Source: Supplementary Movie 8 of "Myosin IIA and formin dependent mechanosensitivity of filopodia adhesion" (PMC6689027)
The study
The authors induce filopodia (thin, actin-cored cell extensions) in cultured cells by overexpressing the motor protein myosin X, and test what myosin II and formins do in their dynamics and adhesion to fibronectin.

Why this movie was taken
Cos-7 cells (monkey, fibroblast-like) have no myosin IIA of their own, so it can be added back. Here a live Cos-7 cell on a fibronectin-coated dish co-expresses myosin X lacking its FERM domain, the part that binds integrin, and myosin IIA. A companion movie shows the truncated myosin X without added myosin IIA. Single panel. By the paper's usual labelling, red should be the truncated myosin X and green the myosin IIA heavy chain (GFP); the available legend does not confirm the colours. Probably structured illumination microscopy. The printed clock runs from 00:00 to 04:05, read as min:s; 50 frames, so about 5 s apart. Scale bar 2 µm.

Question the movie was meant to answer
How do filopodia induced by myosin X without its FERM domain behave over time, and how long do they last, when myosin IIA is also present?

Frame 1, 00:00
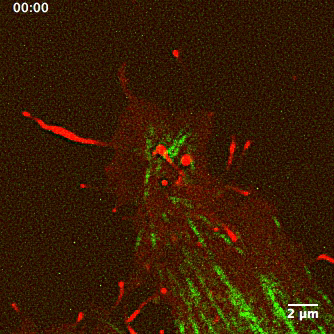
This Cos-7 cell is building filopodia, driven by overexpressed myosin X, while added myosin IIA assembles a contractile network behind them. Filopodia grow as actin polymerises at the tip of a bundle whose barbed ends point outward. Myosin X walks toward those ends and gathers there, and its FERM domain normally binds integrin. The truncated motor should still reach the tips but couple poorly to integrin, so the test is whether myosin IIA tension on the actin can still support adhesion and long-lived filopodia.

Assuming the usual labelling, truncated myosin X already caps many protrusions as compact tip spots just beyond the cell edge. Some spots look isolated, probably because their shafts are too thin or dim to see. One filopodium about 6 µm long carries the motor along a thickened shaft, perhaps through crowding on a thick bundle. Bright spots over the cell body could be dorsal filopodia or aggregates.

Myosin IIA forms streaks, densest deeper in the cell, where their parallel alignment suggests stress fibre-like bundles, and sparser in the thin lobe. It is not evident in the filopodial shafts, so any pull probably acts at their bases. Lifetime and adhesion cannot be judged from one frame.

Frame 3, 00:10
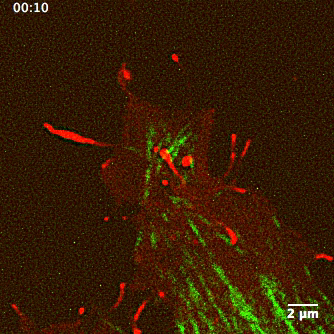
The filopodia are already behaving differently from one another. The longest one is retracting: its tip comes back about 1.5 µm in 10 s, fastest in the first 5 s, while its base stays near the cell edge. The shaft shortens and kinks just behind the tip, so the end evidently lacks a firm hold on fibronectin. About 0.15 µm/s is quicker than typical retrograde actin flow in other cells, so the bundle may also be disassembling or tilting out of focus. A faint myosin IIA streak lies in line with its base and could be pulling there, though this does not prove it.

On the lobe's flank below it, another filopodium's tip swings about 1 µm in 5 s and is gone by 00:10, as truncated myosin X appears at the nearby cell edge. It may have folded back or collapsed, so it too seems poorly held.

By contrast, the paired filopodia on the opposite side of the lobe keep their tips nearly still, so not every one is failing. In the dim protrusion ahead of the lobe, the motor brightens near the base and then forms a bright spot closer to the tip, perhaps by transport outward or a second filopodium entering focus. The main myosin IIA bundles barely change.

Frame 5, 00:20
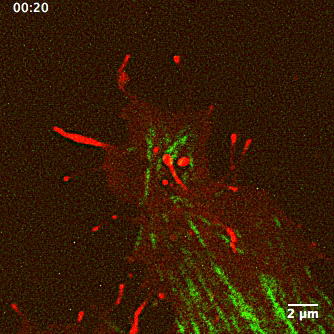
The cell is extending filopodia while drawing others in. At the lobe edge below the retracting filopodium, the spot of truncated myosin X that has just appeared at the margin moves about 2.6 µm outward in 10 s, trailing a faint shaft. Roughly 0.25 µm/s fits actin polymerisation at the tip with the motor keeping pace, so losing FERM does not prevent tip-led growth here. An older filopodium vanished from this flank shortly before, so this could be its regrowth rather than a new one. The protrusion ahead of the lobe also lengthens, its motor now extending to the tip as the spot behind spreads out.

The longest filopodium has slowed to about 0.07 µm/s, and its bright shaft slides inward as one piece with little further shortening, favouring rearward pull or flow over disassembly. In one of the paired filopodia, a spot drifts baseward at a similar speed while the tip stays put; tip assembly probably balances rearward flow there. Near the far cell margin, another filopodium all but vanishes, through collapse or leaving focus. Myosin IIA bundles barely change, so their role remains unproven.

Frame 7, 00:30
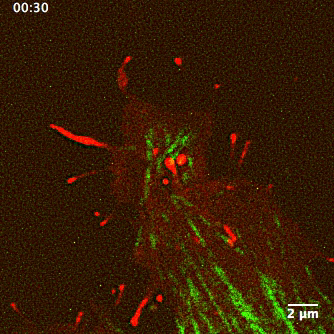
The cell is still trading filopodia, and the longest one has gone from net retraction to slow regrowth. Its tip creeps out about 0.3 µm while its thickened shaft slides about 0.5 µm toward the cell, so rearward flow persists and tip assembly now probably outpaces it. Retraction was therefore reversible, not a committed collapse.

At the lobe's opposite corner, truncated myosin X moves out about 1.5 µm in 10 s, fitting a new tip-led filopodium. The earlier fast-growing one has stalled and slipped back slightly, its shaft now clearer. Below the lobe, one spot advances while its neighbour retreats at about 0.07 µm/s, although their close approach leaves identities uncertain. Neighbours thus switch independently, arguing against one cell-wide pull setting their fate.

Over the cell body, a motor-rich shaft shortens within 5 s while its round head barely moves, perhaps a dorsal filopodium tilting out of focus. Myosin IIA bundles hold steady, so tip assembly probably varies more than contraction.

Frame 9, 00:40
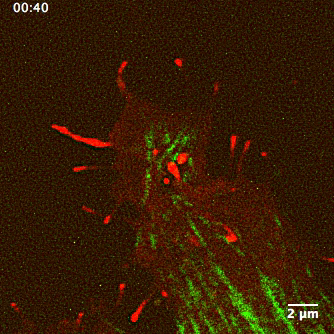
The cell shows here that a filopodium can grow well yet hold the fibronectin poorly. The earlier fast-growing filopodium swings its tip about 0.8 µm sideways around its base, so that tip is not firmly anchored and is probably free in the medium. On the other side, a spot of truncated myosin X runs about 2.2 µm out from the edge beside the paired filopodia, speeding from roughly 0.17 to 0.27 µm/s, as expected of fast tip assembly.

Below the lobe, the two neighbours now separate clearly: one advances about 0.8 µm in 5 s, then almost stops as its motor spreads along the shaft, while the other keeps retreating.

The longest filopodium nearly holds its tip while its thick motor-rich region slides in at about 0.07 µm/s, so assembly and rearward flow roughly balance. The faint myosin IIA streak at its base fades without slowing that flow, weakening the earlier idea that it pulls there, though it may have left focus.

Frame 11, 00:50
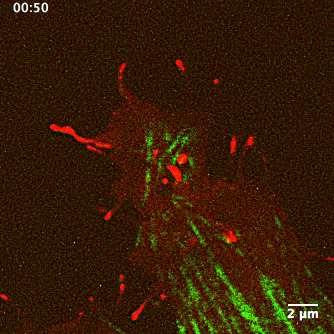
The cell keeps losing hold of filopodia that had just grown well. The swinging filopodium now sweeps about 1.7 µm, mostly in the first 5 s, until it lies beside the base of the longest one. Its visible shaft shifts as well as its tip, so its root probably moves along the cell edge rather than acting as the fixed pivot I described. This strengthens the case for weak anchorage.

Beside the paired filopodia, the recent fast runner stalls and loses its bright cap of truncated myosin X, leaving a faint curved shaft; the motor has dispersed or the tip has left focus. Below the lobe, the outer neighbour fades back too.

The longest filopodium holds its tip but becomes wavy, perhaps buckling, while a thin veil of cell edge spreads roughly 1 µm along its base. Elsewhere, a tip near the far margin advances about 1 µm in 5 s, then stops. Myosin IIA bundles stay steady throughout, so their presence alone does not stabilise these filopodia.

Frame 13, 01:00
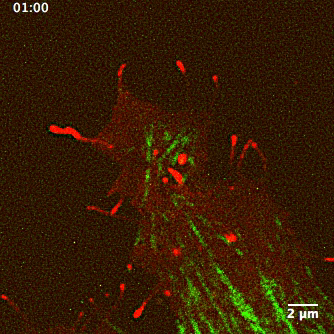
The cell is now spreading membrane around its filopodia while several lose position independently. The cell edge fills in about 0.7 µm along the base of the protrusion ahead of the lobe, whose shaft straightens, and a small pointed protrusion appears on the lobe's flank. Actin assembly in the thin edge probably drives this.

The longest filopodium holds its tip, but truncated myosin X thins along the inner shaft and stays dense in the outer half. The motor may be walking tipward, or the inner shaft may be leaving focus. Its bends barely move, so the earlier rearward flow has slowed. The filopodium that swept against its base is no longer distinct within 5 s, through merging or collapse.

Beside the paired filopodia, the faded runner regains motor and meets a neighbour's tip in an arch, so it had not disassembled. Below the lobe, one spot returns steadily at about 0.09 µm/s while its neighbour holds. Myosin IIA bundles stay steady.

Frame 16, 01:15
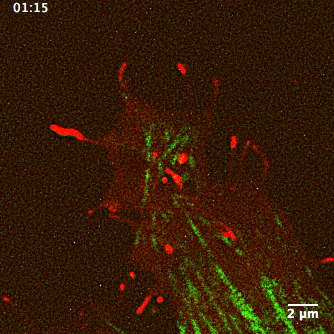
The cell is now reshaping its edge around filopodia that remain mobile. On the lobe's flank, the edge fills a bay by roughly 0.7 µm, and the short, thick filopodium beside it becomes a diffuse patch of truncated myosin X, probably engulfed or collapsed. Its longer neighbour draws its tip back by well over 1 µm. The flank's pointed protrusion, meanwhile, loads motor as a short rod by 01:10, and a compact tip lies about 1 µm farther out 5 s later at the end of a faint shaft, fitting fresh tip-led growth from that point.

Ahead of the lobe, the recent edge advance reverses and bares more shaft while the filopodium's tip holds, so tip and edge move independently. Several tips lose their compact motor cap without retracting much; motor spreads along one far-side shaft, and the arched pair separates. Below the lobe, one tip wags back and forth about 0.5 µm every 5 s, again suggesting weak anchorage. Over the cell body, a compact spot resolves into two rods, favouring dorsal filopodia over an aggregate there. The longest filopodium and the myosin IIA bundles hold steady.

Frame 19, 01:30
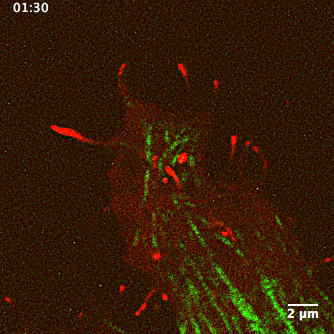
The cell is now spreading its edge over ground where filopodia stood. Within 5 s, thin cytoplasm fills most of the bay in the lobe's flank and the diffuse patch of truncated myosin X disperses, strengthening the earlier idea of engulfment. The filopodium growing from the flank's point lengthens by roughly another 1.5 µm by 01:20, bending as it goes and carrying only a dim tip; it then shortens to a faint stub by 01:30. This growth was real but brief, and the bending suggests little grip. Farther down the lobe the margin advances roughly 0.7 µm, probably by actin assembly, and the nearer of two neighbouring tips there vanishes, perhaps swung into the edge or out of focus.

A motor spot over the cell body glides about 1 µm toward this margin, slowing from about 0.09 to 0.04 µm/s, possibly a dorsal filopodium leaning or being carried by the spreading edge.

The longest filopodium straightens without moving its tip, so the compression that may have buckled it has probably eased. On a far-side filopodium, motor spread along the shaft becomes a compact tip again, so losing the cap need not mean collapse. Myosin IIA bundles change little.

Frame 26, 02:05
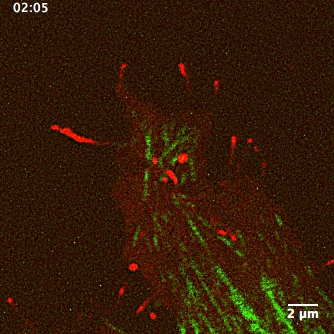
The cell gives up some of its newly covered ground while most filopodial tips hold. At 01:35 a filopodium with a motor-rich tip lies along the flank's margin, probably the bent one swept against the edge, and its bright tip is gone 5 s later. The flank then withdraws by roughly 0.5–1 µm, so that spreading was reversible. The motor spot over the cell creeps until about 01:55, then runs about 1.2 µm outward in 10 s and reaches the margin as the edge stays put or retreats. Being carried by a spreading edge, as I suggested, therefore looks unlikely; a dorsal filopodium leaning or growing outward fits better. Below the lobe, a neighbouring tip also moves outward, by about 1.5 µm, mostly after 01:40.

The longest filopodium keeps its tip nearly fixed, but its thick load of truncated myosin X spreads about 0.7 µm inward and becomes narrower and wavy, probably through rearward flow with motor redistribution. Its tip and those ahead of the lobe barely move over 35 s, so positional stability without FERM is possible, though adhesion and balanced assembly look alike here. The main myosin IIA bundles remain largely unchanged.

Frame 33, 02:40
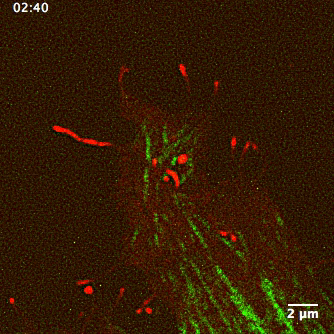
The cell now has its large, round load of truncated myosin X well past the margin. The load creeps for 15 s, runs about 1.8 µm between 02:20 and 02:30 (roughly 0.18 µm/s), then slows, while the nearby edge does not follow. A filopodium growing or leaning outward remains possible, but no shaft to the cell is visible, so a detached fragment fits as well. A smaller motor spot that appears ahead of it runs farther out and becomes a rod with its own faint shaft leading back to the margin, so this one is a filopodium. The round load crosses it at 02:35 and passes on, so the two are separate structures.

The longest filopodium's tip gives back only about 0.2 µm while its thick motor load reaches about 1 µm farther inward, continuing the rearward flow and redistribution. Ahead of the lobe, one filopodium loses its bright cap and its end hooks, whereas two neighbouring tips hold. On the far side, two tips converge again and two faint filopodia disappear, by collapse or loss of focus. The main myosin IIA bundles barely change, but the oblique streaks crossing the lobe break into short, faint pieces, partly bleaching perhaps. Stability still varies filopodium by filopodium.

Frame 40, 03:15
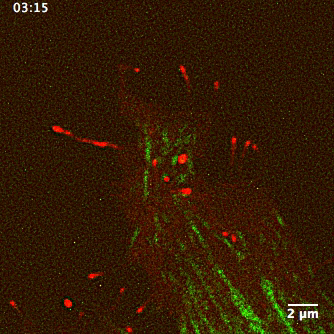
The cell's filopodia keep diverging: mobile ones change course while the longest one's tip stays put. The round load of truncated myosin X moves another 1.7 µm or so away from the lobe, fastest in the first 5 s (about 0.1 µm/s), and still shows no shaft. The nearby rod meanwhile draws back roughly 0.9 µm along its own shaft, so the two remain independent. Closer to the lower margin, another tip probably advances nearly 2 µm.

In the longest filopodium, the motor load splits: one part stays at the steady tip while the inner part slides about 0.6 µm cellward (0.02 µm/s), slower than before. Tip assembly probably still balances rearward flow.

Ahead of the lobe, one filopodium's end flicks by up to 1 µm, implying little grip, beside two steady neighbours. Over the cell body, a curved, motor-rich rod swings around and becomes compact, fitting a free dorsal filopodium. Myosin IIA bundles again barely change.

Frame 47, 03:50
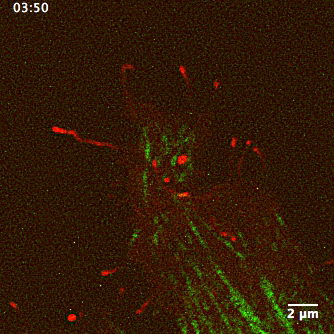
The cell's filopodia are redistributing their motor while keeping very different tip behaviours. The longest one holds its tip, but truncated myosin X thins in the inner shaft, and a sharp kink forms just behind a thickened outer part. Rearward flow or compression against a steady tip could bend it this way, which hints at some hold on the surface without proving adhesion. Ahead of the lobe, the flicking filopodium loses its compact cap as motor spreads along a hooked shaft; its neighbours stay put.

Near the lower margin, the rod waits until 03:25, retracts about 0.7 µm in 5 s, then nearly stops, so its retraction is stepwise. The round motor load moves on outward by about 0.9 µm until 03:35, then turns sharply and runs roughly 1 µm back toward the lobe's side by 03:50. Such a reversal fits a loosely held or drifting structure, not a growing filopodium. On the lobe's flank, two short, faint filopodia become visible, newly grown or left exposed by the edge.

Over the cell body, one dorsal motor rod dims and overlaps a myosin IIA patch, probably superposition rather than recruitment. The main bundles remain unchanged.

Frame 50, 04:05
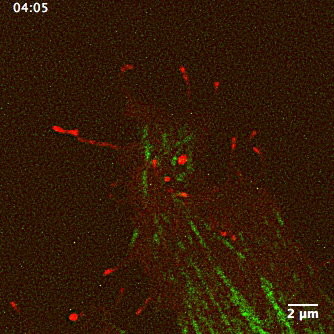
The cell ends the recording with filopodia still growing and shrinking independently. Among the far-side converging pair, one tip runs about 0.9 µm outward by 04:00 (roughly 0.09 µm/s), then stalls as its motor cap elongates, while its partner holds, so tip assembly probably restarted in one filopodium alone. Near the lower margin, the rod creeps back another 0.3 µm, and the round motor load has nearly stopped.

In the longest filopodium, tip and kink stay put while truncated myosin X gathers at the kink, perhaps arriving from both sides or piling up where the bundle folds. Ahead of the lobe, the hooked shaft fades within the last 5 s but its end remains, fitting motor loss or tilt rather than retraction.

Myosin IIA bundles remain steady. The longest filopodium thus lasted at least four minutes without FERM on its motor, beside much less stable ones. Whether myosin IIA helped it last needs the companion movie, and adhesion remains unproven.

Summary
This Cos-7 cell makes filopodia by polymerising actin at their tips, while rearward flow draws the bundles back. Assuming the usual labelling, FERM-less myosin X still reaches the tips, and myosin IIA sits in streaks deeper in the cell, not visibly in the shafts.

Early on, the longest filopodium retracted about 2 µm (00:00–00:25), then held its tip until 04:05 while its motor load slid inward, mostly before 00:50 and again after 02:00. Others ran out at up to about 0.3 µm/s and stalled. One swung sideways and was lost as a distinct structure by 01:00; another grew from the lobe's flank by 01:20, bent, shortened and was probably the one lying against the edge at 01:35. Both are consistent with poor grip.

The cell edge spread into the lobe's flank by 01:30 and withdrew by 02:05. Several tips ahead of the lobe and beside it barely moved from 01:15 to 04:05, while neighbours flicked, hooked or faded. The main myosin IIA bundles kept their layout, though the small streaks in the lobe gradually rearranged and dimmed, with bleaching probably contributing. No filopodial event could be tied to a myosin IIA change.

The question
The movie answers this partly. With myosin IIA present, filopodia behave as a mixed population. The longest persists throughout (00:00–04:05), with its tip nearly fixed from 00:30, and several others stay for minutes (compare 01:15, 02:40 and 04:05). Mobile ones lose position or disappear within roughly a minute (the swinging one, 00:10–00:50; the flank one, 01:00–01:40).

A typical lifetime cannot be given. The longest-lived filopodia outlast the recording, and some losses may be tips leaving focus or losing motor. Supplementary Movie 7, which shows only the motor in the same format and is probably the companion without myosin IIA, also has at least three filopodia lasting its whole four minutes, beside others that bend and vanish. Persistence in this one cell therefore does not show that myosin IIA stabilises filopodia or restores adhesion. In U2-OS cells, deleting this domain impairs integrin activation at filopodial tips but not integrin delivery (PMC8456781), so grip here may be weak rather than absent. Many cells and an adhesion marker are needed.

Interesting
First, the longest filopodium's motor load slid cellward while its tip held (02:05–03:15), and a kink followed by 03:50. Tip assembly may balance rearward flow, with or without surface grip. I am fairly sure of the sliding and unsure of the cause; two overlapping filopodia could mimic the kink. Actin speckles or photoactivation, with talin or vinculin imaging, would test this.

Second, tips lost their motor cap and regained it without collapsing (01:15–01:30). Cap-based tracking could therefore underestimate lifetime. I am moderately sure, because focus changes could contribute. A membrane or actin marker with fast z-stacks would separate these.

Third, a round motor load travelled about 8 µm from over the cell body to beyond the margin (01:15–04:05), crossing another filopodium at 02:35 and doubling back after 03:35. It showed no shaft, unlike its neighbour, so it could be a leaning dorsal filopodium or a detached fragment. The movement is clear; the nature is uncertain. Volumetric membrane imaging would show any connection, and photobleaching could test exchange with the cell.

